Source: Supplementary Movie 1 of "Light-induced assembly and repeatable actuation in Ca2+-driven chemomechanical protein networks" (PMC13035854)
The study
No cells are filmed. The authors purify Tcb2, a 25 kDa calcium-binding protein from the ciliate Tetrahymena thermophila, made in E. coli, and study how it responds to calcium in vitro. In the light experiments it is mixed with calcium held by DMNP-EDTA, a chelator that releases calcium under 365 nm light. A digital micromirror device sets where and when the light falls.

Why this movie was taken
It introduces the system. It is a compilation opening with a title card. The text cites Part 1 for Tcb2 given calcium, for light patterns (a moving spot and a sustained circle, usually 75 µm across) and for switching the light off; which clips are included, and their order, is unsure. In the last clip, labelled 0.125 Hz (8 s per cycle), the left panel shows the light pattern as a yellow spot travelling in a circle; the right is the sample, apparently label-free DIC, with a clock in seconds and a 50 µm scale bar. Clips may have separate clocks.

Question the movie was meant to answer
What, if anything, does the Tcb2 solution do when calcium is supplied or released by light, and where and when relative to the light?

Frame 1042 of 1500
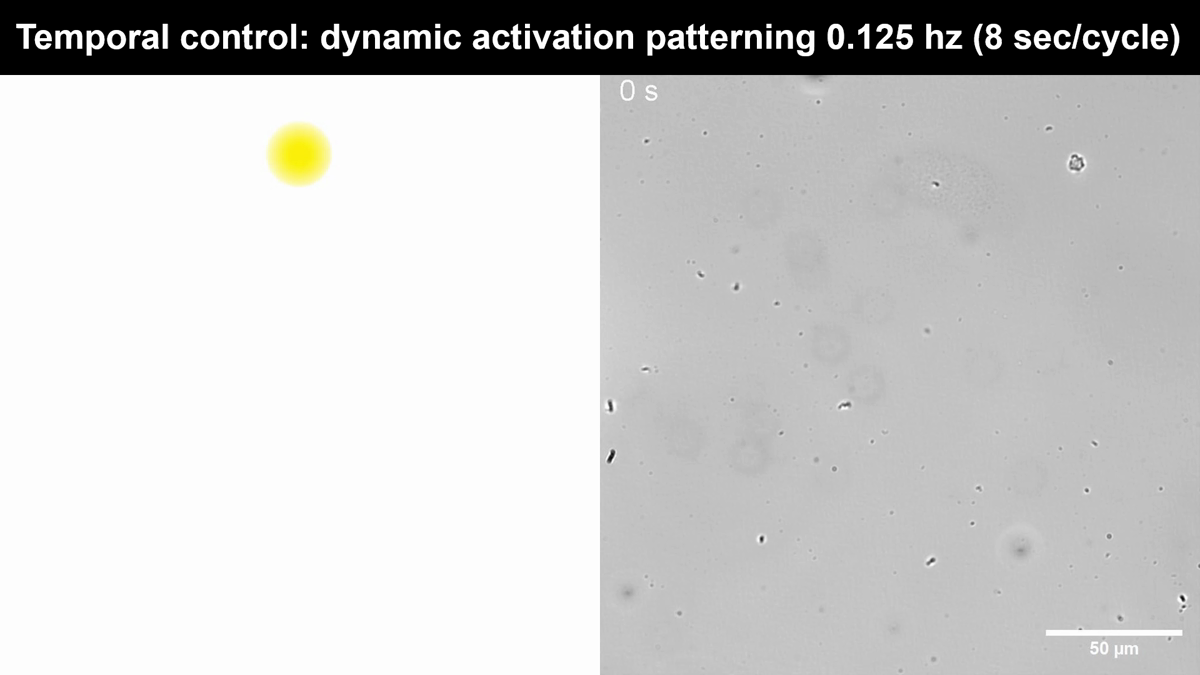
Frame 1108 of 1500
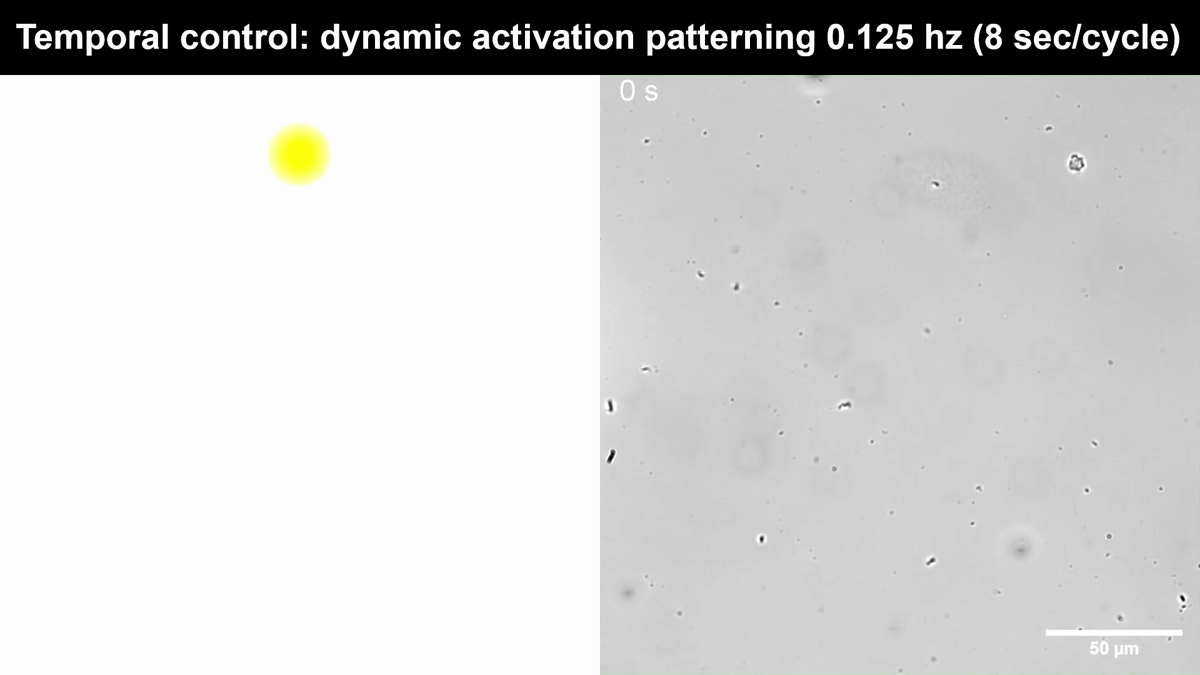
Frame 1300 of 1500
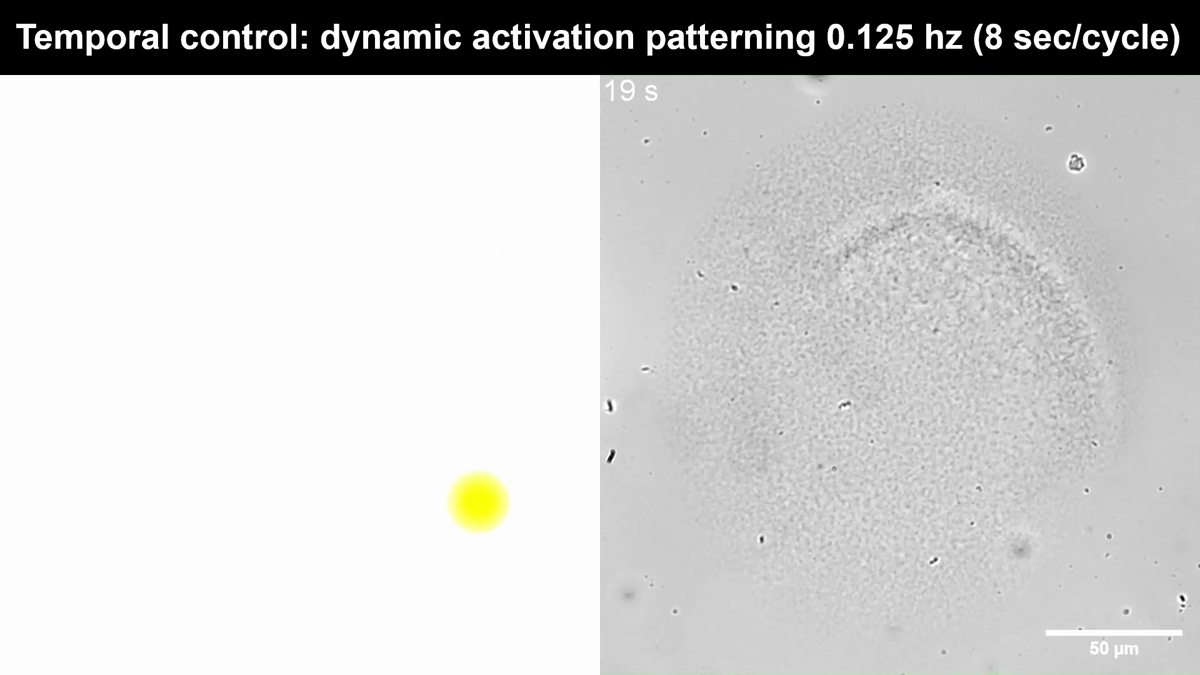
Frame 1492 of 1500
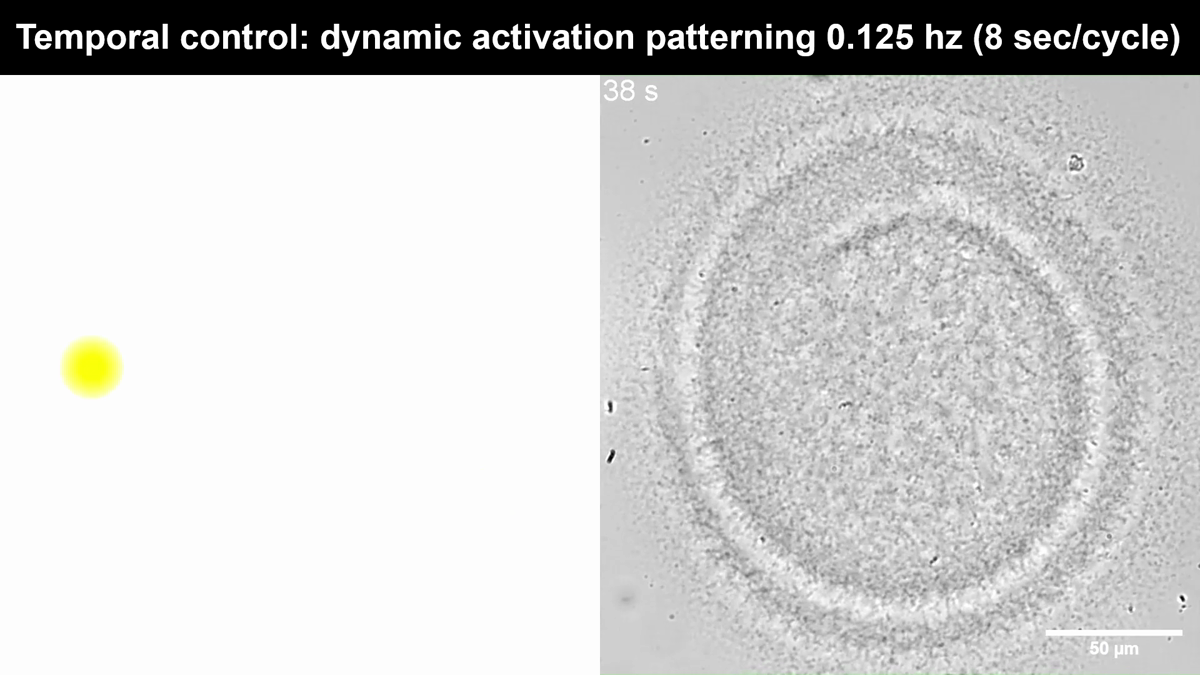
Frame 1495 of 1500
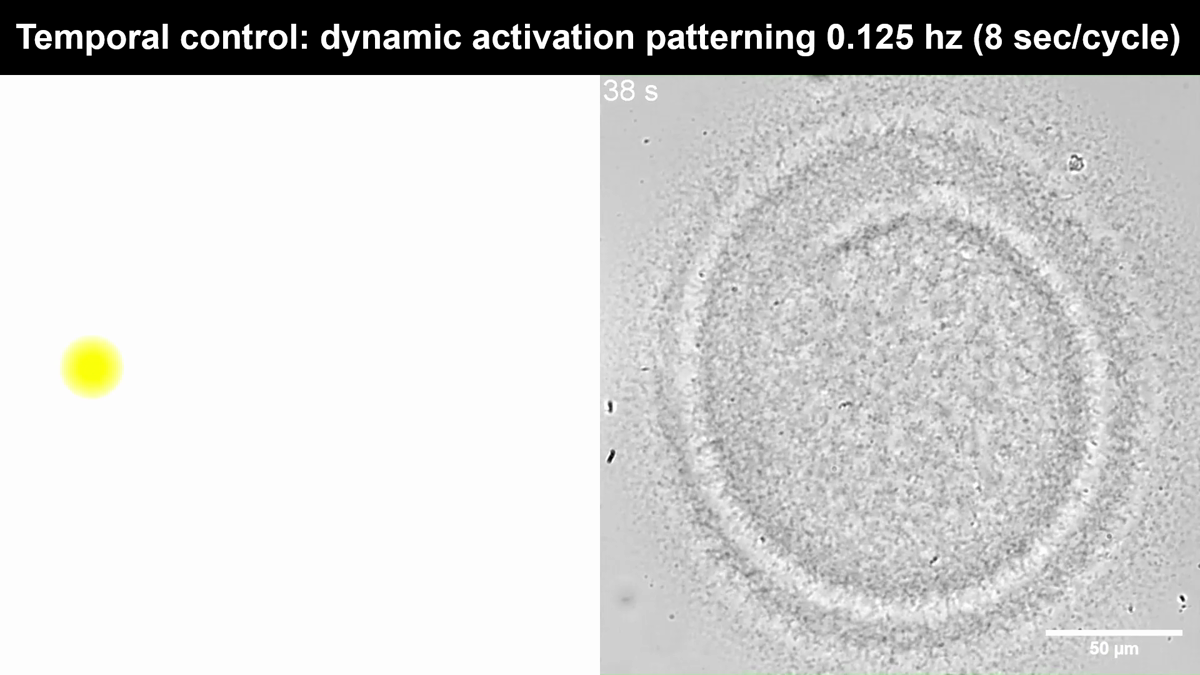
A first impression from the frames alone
The spiral seam appears just inside the receded edge of older mesh, as if it were a weld between two generations of network. Seen: from about 14 s a dense rim with a pale band about 10 µm wide outside it grows clockwise, close to where second-lap mesh had drawn back, and new mesh forms beyond it. The dense-inside, pale-outside order holds around the circuit instead of reversing on opposite sides. A simple directional DIC shadow should reverse, so the contrast probably reflects a radial change in protein density, thickness or refraction. Earlier notes measured mesh creeping about 1 µm toward the dense zone from both sides. Inference: surviving, calcium-loaded mesh may capture or pull on freshly assembled Tcb2, concentrating protein on one side and depleting it on the other. The pattern would then encode where old mesh survived, not the light path alone.

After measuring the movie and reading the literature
Protein seam forms near where old mesh ended
In one clip of a calcium-driven protein solution lit by a circling spot, a dark-and-pale seam appears only where mesh from the previous lap survived, close to the edge to which it had shrunk, though why it forms was not tested.

Tcb2 is a ciliate protein that knits into a mesh when light releases calcium and dissolves slowly in the dark. Here a light spot goes round a fixed circle in eight steps per lap. The first reader saw a dense rim with a paler band outside it and proposed a weld between old and new mesh.

What counts against that comes first. The cause could not be tested: no labelled protein, no varied dark gap, and laps with more surviving mesh have also had more calcium. The finest version of the position claim failed. Once the spiral's overall trend and off-centre shape are removed, the seam follows the old edge only moderately (r=0.25-0.61), and the new mesh's outer edge does better (0.76-0.81). In 3 of 10 light steps the within-step correlation is negative. "Just inside" the old edge holds in 10, 8 or 5 of 10 steps, depending on threshold. There is one clip.

The seam itself is real. It starts at frame 1258 and lengthens with each light step. It is dark inside and pale outside at 200 of 200 angles, so it is not a directional DIC shadow. The pale band is about 6 µm wide at half height, on a scale that Fig. 1g contradicts about twofold.

Two things tie it to older mesh. Where previous-lap mesh survived, a seam formed at 10 of 10 angle-and-lap positions; where the same light fell on almost no surviving mesh, at 0 of 6. Taking one mean per light step, the seam's radius follows the old edge with r=0.97-0.98, against 0.69-0.73 for the new edge and 0.59-0.77 for the edge a lap earlier. So the old mesh probably sets whether and roughly where the seam forms; the exact line is unresolved.

The weld is not supported. Right beside the forming seam, mesh did not move in 4 of 6 sectors, and later motion was near that of stationary specks. The paper offers a simpler cause: protein binds first at a network's edge, leaving a trough outside, as its beads and model show. I infer this happens again on relighting. The pale band is brighter than the starting solution, so refraction probably adds to it.

The seam is printed in Fig. 1g but not discussed in the passages read. The simulated seam winds clockwise inward, the real one clockwise outward. Pulsed light also makes rings, but I could not match them to earlier edges.

Verdict: a real seam that needs surviving mesh in this clip, most likely a repeated-light case of known boundary accumulation.

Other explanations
(a) Calcium or protein dose threshold reached with lap number, independent of old mesh: about 0.2. For: dose and survival covary; new-edge tracking is good after detrending. Against: the seam already forms late in lap 2 at the 2 positions where mesh survived.

(b) Edge of the high-calcium zone in the new pulse (seam set from the new mesh side): about 0.15. For: partial r 0.76-0.81 with the new edge. Against: the gap to the new edge ranges from 9 to 38 µm and raw r is 0.69-0.73.

(c) Purely optical edge effect at a density step, no depletion: about 0.25, and it may coexist. For: an antisymmetric pair overshooting baseline. Growing contrast fits either.

(d) Mechanical weld or pulling: about 0.1. For: mesh inside moved outward by up to +0.8 µm in 2-3 s in some patches, and mesh outside by -0.27 µm in one sector. Against: nearest the forming seam, motion was 0 in 4 of 6 sectors, +0.12 in one and -0.02 in one; later motion of -0.02 to -0.19 µm or +0.03 to +0.19 µm is near speck drift. Motion between samples is not excluded.

(e) Directional DIC shadow: excluded, 200 of 200 angles keep one polarity.
(f) Light path alone: under 0.05; 6 of 6 lit lap-2 positions gave no seam, and one top angle has windings at 57 and 88 µm.
(g) Splicing or drift: no evidence.

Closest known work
PMC13035854 (source, opened in part): same clip printed in Fig. 1g; boundary accumulation and outside depletion measured with beads and modelled. Left as new: seam present only where previous-lap mesh survived, near its receded edge, and the opposite winding of real and simulated seams.
PMC12661445 (opened, keyword passages only): Tcb2 networks grow past the lit area, partly recede after one pulse, and have a calcium threshold at the boundary; no relighting seam in the passages read.
PMC3795573 (abstract opening only): depletion zone round a growing protein crystal; same general diffusion idea, different system.
PMC10683069 (abstract opening only): precipitation bands behind a diffusion front; bands form without repeated light.

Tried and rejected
First seam trace wrapped round the image edge; redone with bounds. Light-path circle from new-mesh centroids had residuals to -38 µm and was not used; the seam-minus-light-path offsets printed there are discarded with it. Ring positions in the pulsed movie jumped between rings, so no repeat is claimed. First motion script failed, rewritten. Second-winding test not done because texture saturated. Detrended test run at review weakened the old-edge claim, and probabilities were lowered (0.9 to 0.7; 0.65 to 0.55; novel case 0.4 to 0.3).

